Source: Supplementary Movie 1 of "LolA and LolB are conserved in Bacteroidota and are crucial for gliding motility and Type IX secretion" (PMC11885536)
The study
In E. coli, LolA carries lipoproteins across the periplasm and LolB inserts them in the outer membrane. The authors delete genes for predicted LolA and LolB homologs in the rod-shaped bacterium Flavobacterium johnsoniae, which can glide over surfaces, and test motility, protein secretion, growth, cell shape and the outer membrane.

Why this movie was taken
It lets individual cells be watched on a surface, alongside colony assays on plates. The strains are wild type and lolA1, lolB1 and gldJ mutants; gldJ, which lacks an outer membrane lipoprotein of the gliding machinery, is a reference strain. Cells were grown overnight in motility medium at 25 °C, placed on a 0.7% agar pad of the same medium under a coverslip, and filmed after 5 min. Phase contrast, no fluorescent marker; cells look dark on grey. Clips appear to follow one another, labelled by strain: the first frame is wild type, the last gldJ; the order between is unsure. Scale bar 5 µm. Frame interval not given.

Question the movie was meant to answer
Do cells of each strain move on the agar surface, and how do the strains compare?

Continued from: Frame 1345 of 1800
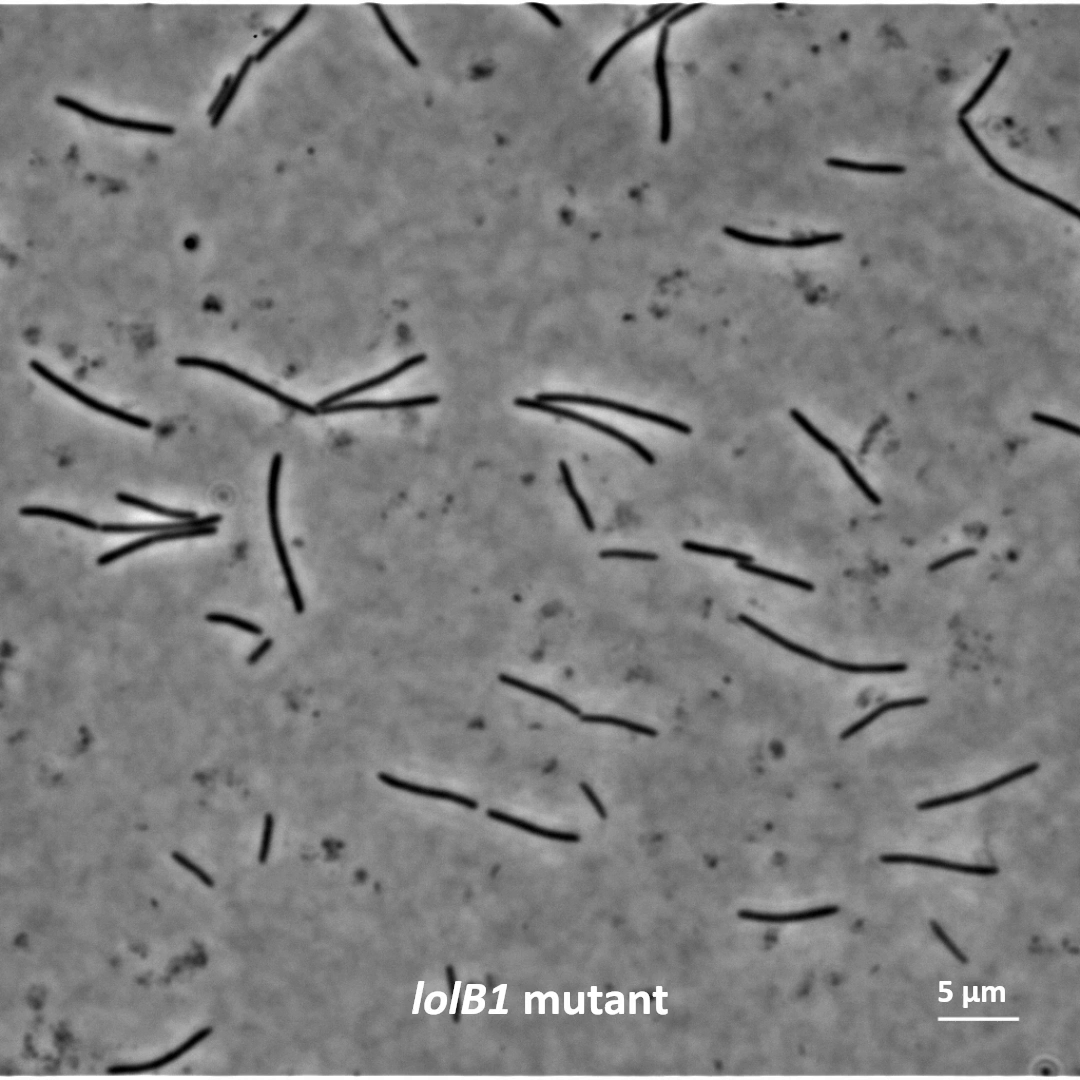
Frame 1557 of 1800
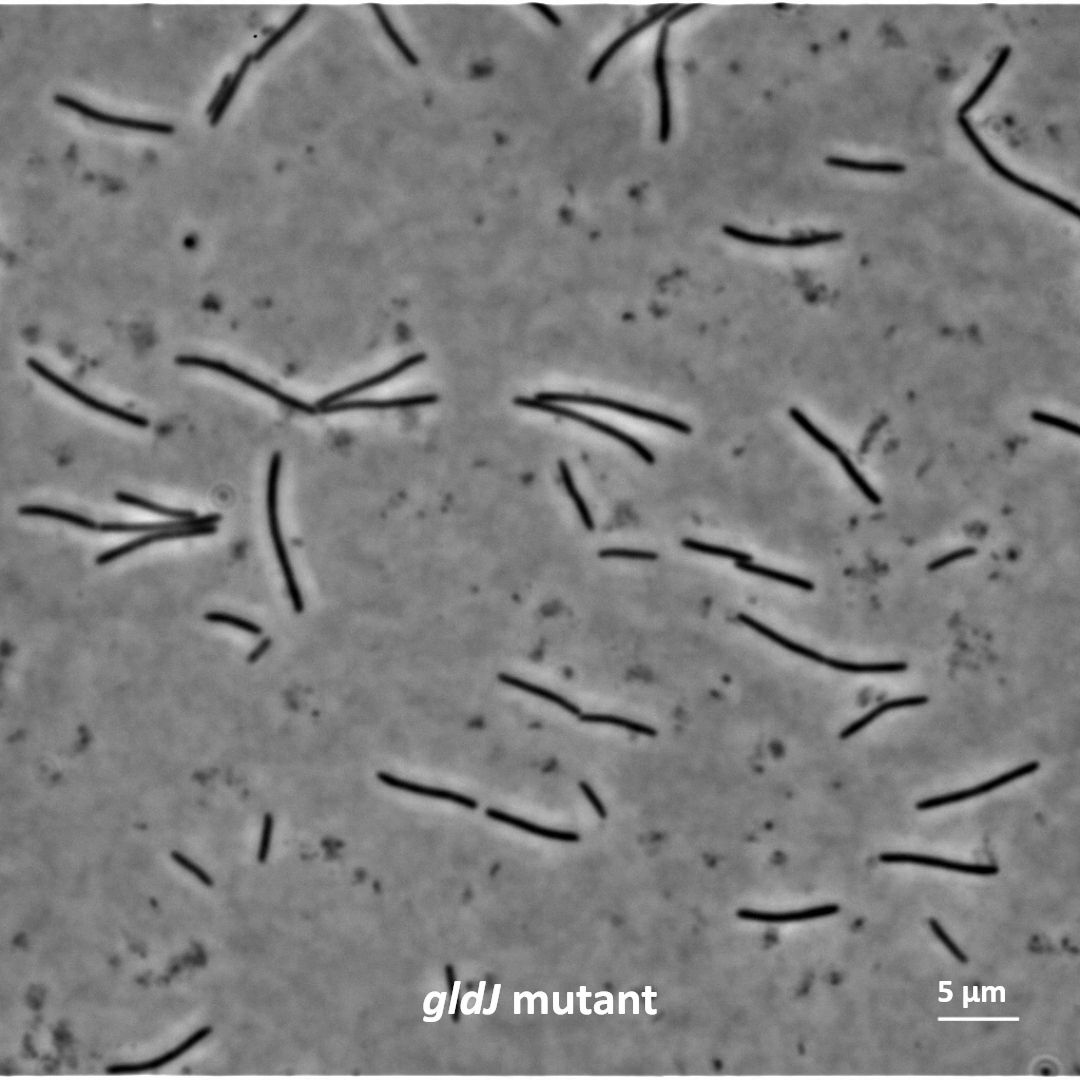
The gldJ cells are not gliding, and their label, now over the same unchanged cells, confirms that the previous frame already showed this strain. Over 212 frames, close to the interval in which a wild-type rod ran about 15 µm, lone rods, end-to-end pairs and fanned groups keep their places, angles and bends, with no shuttling or pivoting. Offsets of 0.1 to 0.2 µm are too small to count as gliding.

Losing one outer membrane lipoprotein gene is thus enough to reproduce the stillness of lolA1 and lolB1, in cells that stay intact and dark. In other work, gldJ cells fail to secrete SprB and lack its surface filaments, and GldJ lies on a rail-like structure thought to be the track (PMC9870892). Deleting gldJ also appears to destabilise GldK, and truncated GldJ can stop gliding while secretion continues (PMC8444969), so this mutant may have lost more than the track. The match makes failed delivery of GldJ or its partners a plausible cause in the lol mutants, but a shared endpoint cannot prove a shared cause. Joined cells also stay together here, as expected if gliding normally helps pull them apart.

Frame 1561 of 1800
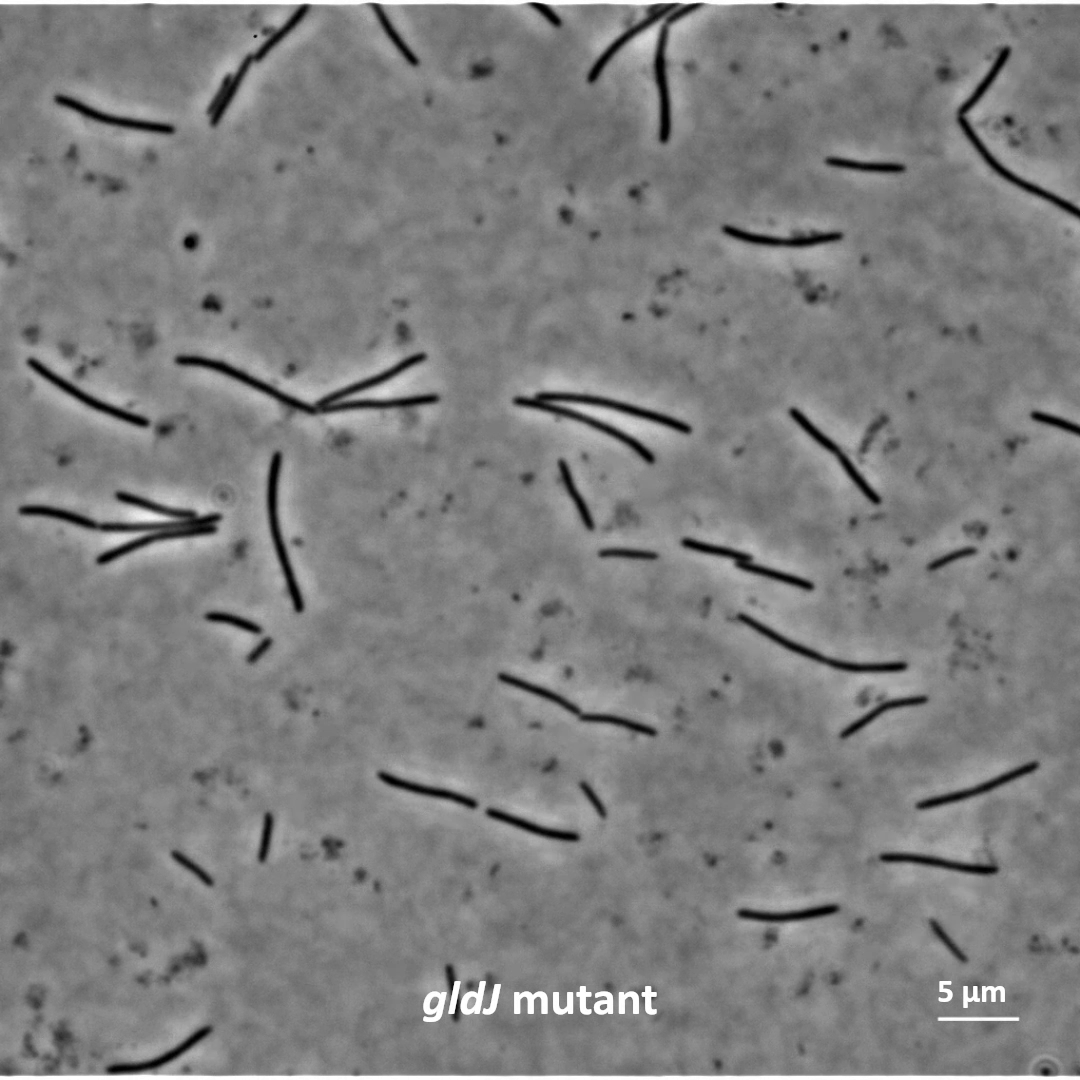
The gldJ cells remain non-gliding: over these four frames, which bring only one new image, lone rods, end-to-end pairs and fanned groups keep their places, angles and bends. So short a stretch adds little by itself, since wild-type cells also pause, but nothing hints at a late start to movement. The slightly crisper cell edges and specks appear across the field without any change in outline, so they reflect focus rather than a change in the envelope.

The specks touching or lying beside several rods also stay where they are. If SprB were moving along these cells, specks stuck to it might be carried along. Other gldJ cells lack SprB filaments (PMC9870892), and the still specks fit that, but only weakly, because they may be stuck to the agar rather than to the cells, and the interval is brief. Whether SprB is absent from the surface or simply not driven cannot be seen here.

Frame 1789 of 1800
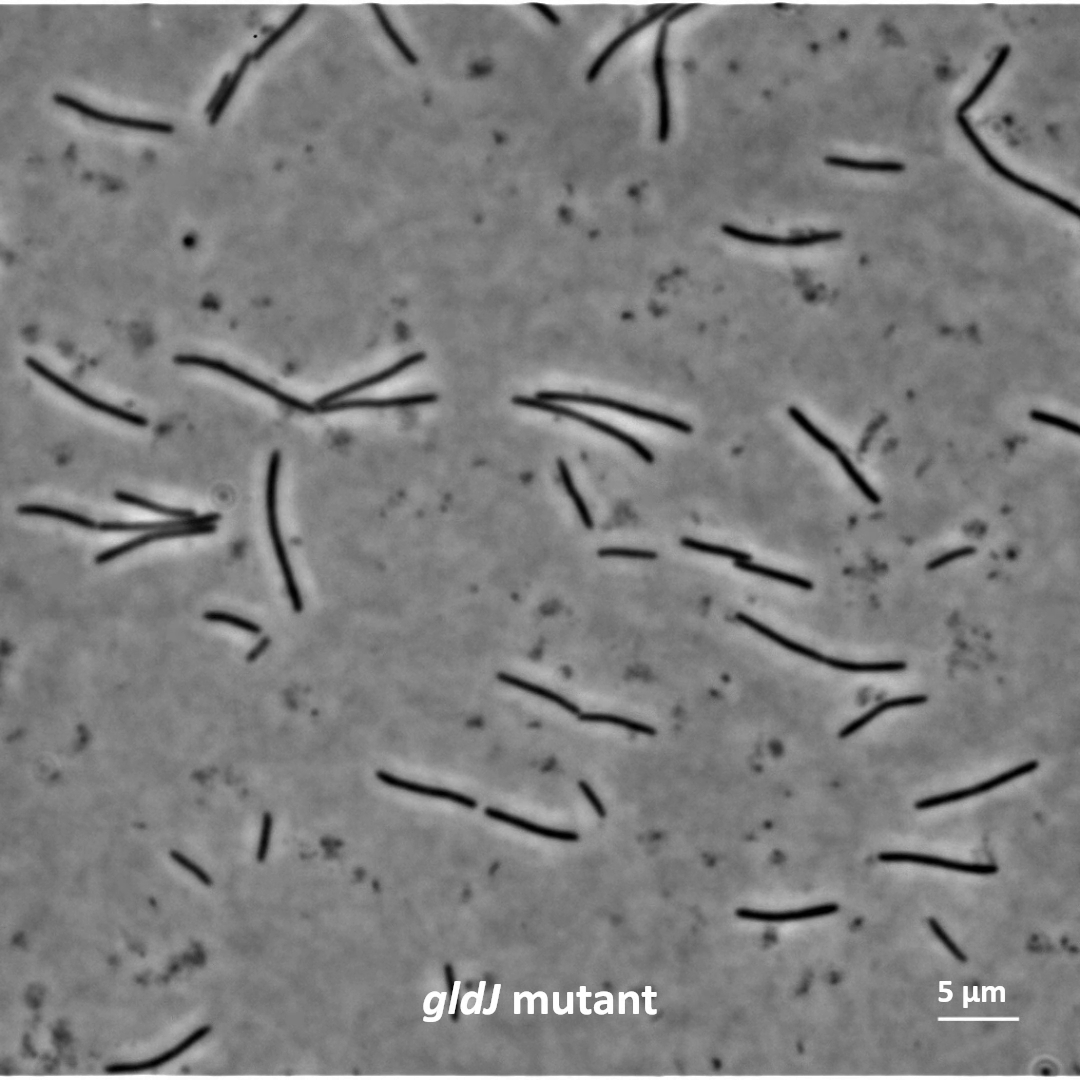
The gldJ cells stay still to the end of their clip: over another 228 frames no lone rod, end-to-end pair or fanned group runs, shuttles or pivots. Cells and the specks around them shift together by only about 0.1 µm, so this is drift of the pad or stage, which probably also explains the similar offsets noted earlier. The clip is now about as long as the wild-type one, so if they share a frame interval, a brief pause cannot account for a whole field without a runner.

No rod visibly lengthens, divides or lyses, so the clip probably covers only a small part of a generation, and joined cells had little time to separate by growth alone.

All three mutants thus lack the gliding seen in part of the wild-type population. That fits LolA1 and LolB1 supplying GldJ or other gliding lipoproteins to the outer membrane, but stillness alone cannot show where those proteins are.

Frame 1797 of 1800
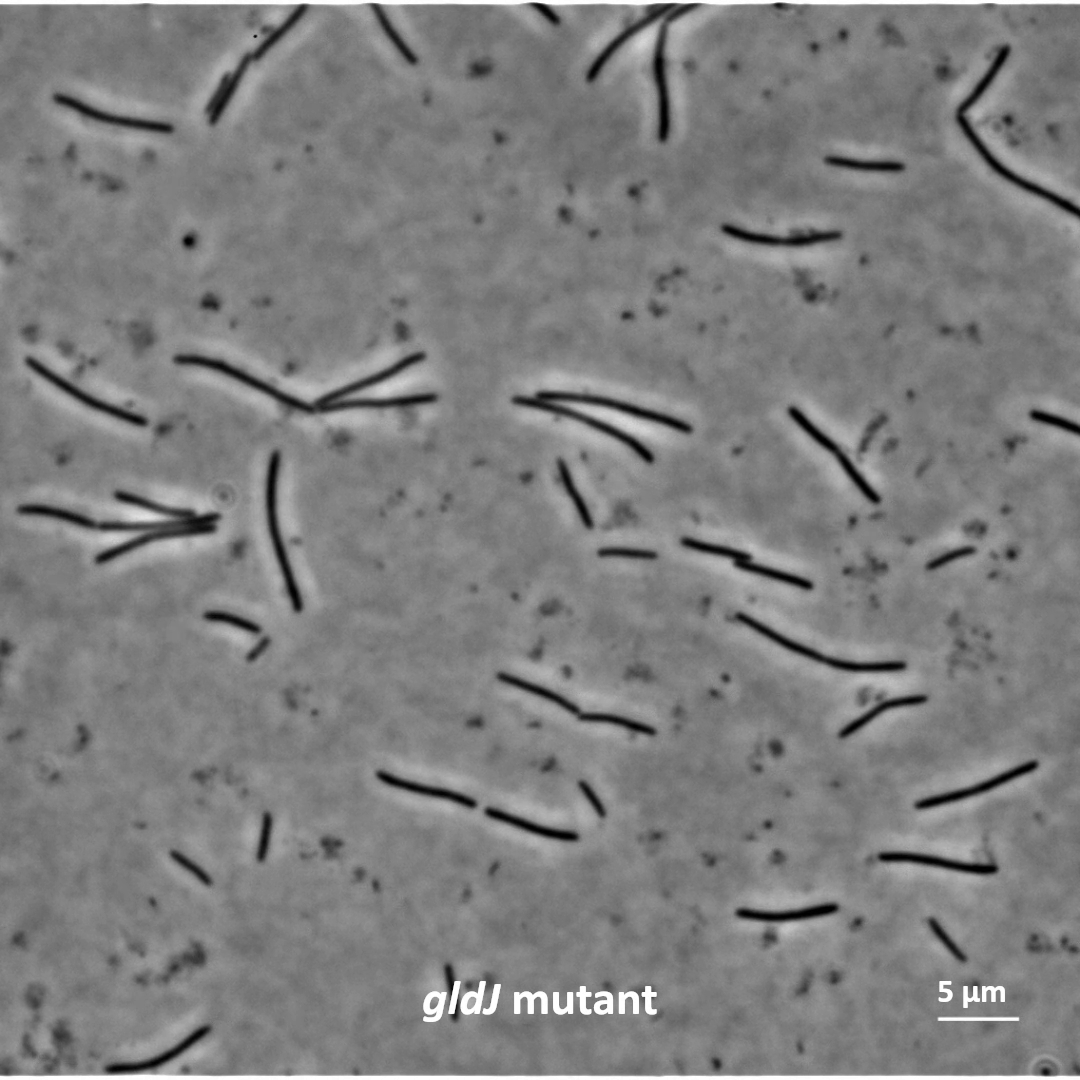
The gldJ cells end the movie as they began their clip, without gliding: over these last eight frames every lone rod, end-to-end pair and fanned group keeps its place, angle and bend, and no cell shuttles or pivots. So short a stretch adds little by itself, but it leaves no late runner in the field. The fanned groups are telling, because their free ends lie on open agar, so neighbours do not block them. If SprB were gripping and being driven, some should slide out, as touching wild-type cells did.

The cells also stay dark and intact, so loss of GldJ probably stops propulsion without gross envelope failure. Whether the lolA1 and lolB1 cells stall for the same reason would need direct evidence, such as GldJ levels in the outer membrane or SprB on the surface.

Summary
Wild-type F. johnsoniae glides without flagella or pili. In the model from other work, inner-membrane motors drive the adhesin SprB along the cell surface, and outer membrane lipoproteins such as GldJ are needed. The frame interval is unknown, so times are frame numbers; each clip holds about 75 images, each held for six frames.

In wild type (frames 1 to 449), some rods ran along their long axes, one for about 15 µm by frame 229. Others reversed, pivoted or slid off neighbours, while many, mostly thin and pale, stayed put. The lolA1 cells (453 to 897) never visibly glided, and pale swollen bodies were present from the start. The lolB1 cells (901 to 1341) also stayed in place, in bundles, a tangle or alone; two touching rods straightened by about 0.2 µm, and an apparent change at one cell tip was only focus. The gldJ cells (1345 to 1797) stayed still apart from drift of the whole field of no more than about 0.1 µm.

LolA1 and LolB1 probably supply gliding lipoproteins to the outer membrane, but no protein was seen.

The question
The movie answers this clearly for the fields shown. Part of the wild-type population glides on agar (frames 1 to 229 and 229 to 449), whereas no lolA1 (453 to 897), lolB1 (901 to 1341) or gldJ cell (1345 to 1797) that I could follow does; none is displaced by more than about 0.15 µm. The lol mutants therefore look like gldJ, non-gliding rather than slowed, and isolated intact rods are as still as clustered ones.

The clips match in number of images, but the comparison still assumes a shared frame interval, and with one field per strain, rare or very slow gliders could be missed. Why the mutants stall is not answered: stillness cannot separate missing lipoproteins from absent SprB, unpowered motors or a general envelope defect.

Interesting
First, large pale swollen bodies and a bulb-ended filament appear with lolA1 (frames 453 to 897) but not lolB1 or gldJ, while small pale specks are several times more plentiful than in wild type with both lolA1 and lolB1. LolA1 loss, and perhaps LolB1 loss, may weaken the envelope beyond the effect on gliding. Confidence is moderate, because culture carry-over could contribute and gldJ has some specks too. Membrane and viability dyes, electron cryotomography and complementation would test this.

Second, most thin, pale wild-type cells barely move while darker, fuller ones run (frames 1 to 449). Many still cells are short, but one thin rod of almost 10 µm is as still, and the longest run is by a rod of only about 5.5 µm. Thin cells may carry few working SprB adhesins, or may be starved or inactive; some dark rods also stay put. Confidence is moderate, the cause unknown. Tracking displacement against length and contrast, with SprB labelling and a membrane-potential dye, would separate these.

Third, gldJ cells lie end to end or in fans (frames 1345 to 1797), and lolB1 cells in bundles and a tangle (901 to 1341). Gliding may help daughters part, or altered surfaces may stick. Confidence is low, since wild-type cells also touch. Filming divisions and comparing a mutant that secretes but cannot glide, such as one with truncated GldJ (PMC8444969), would help.

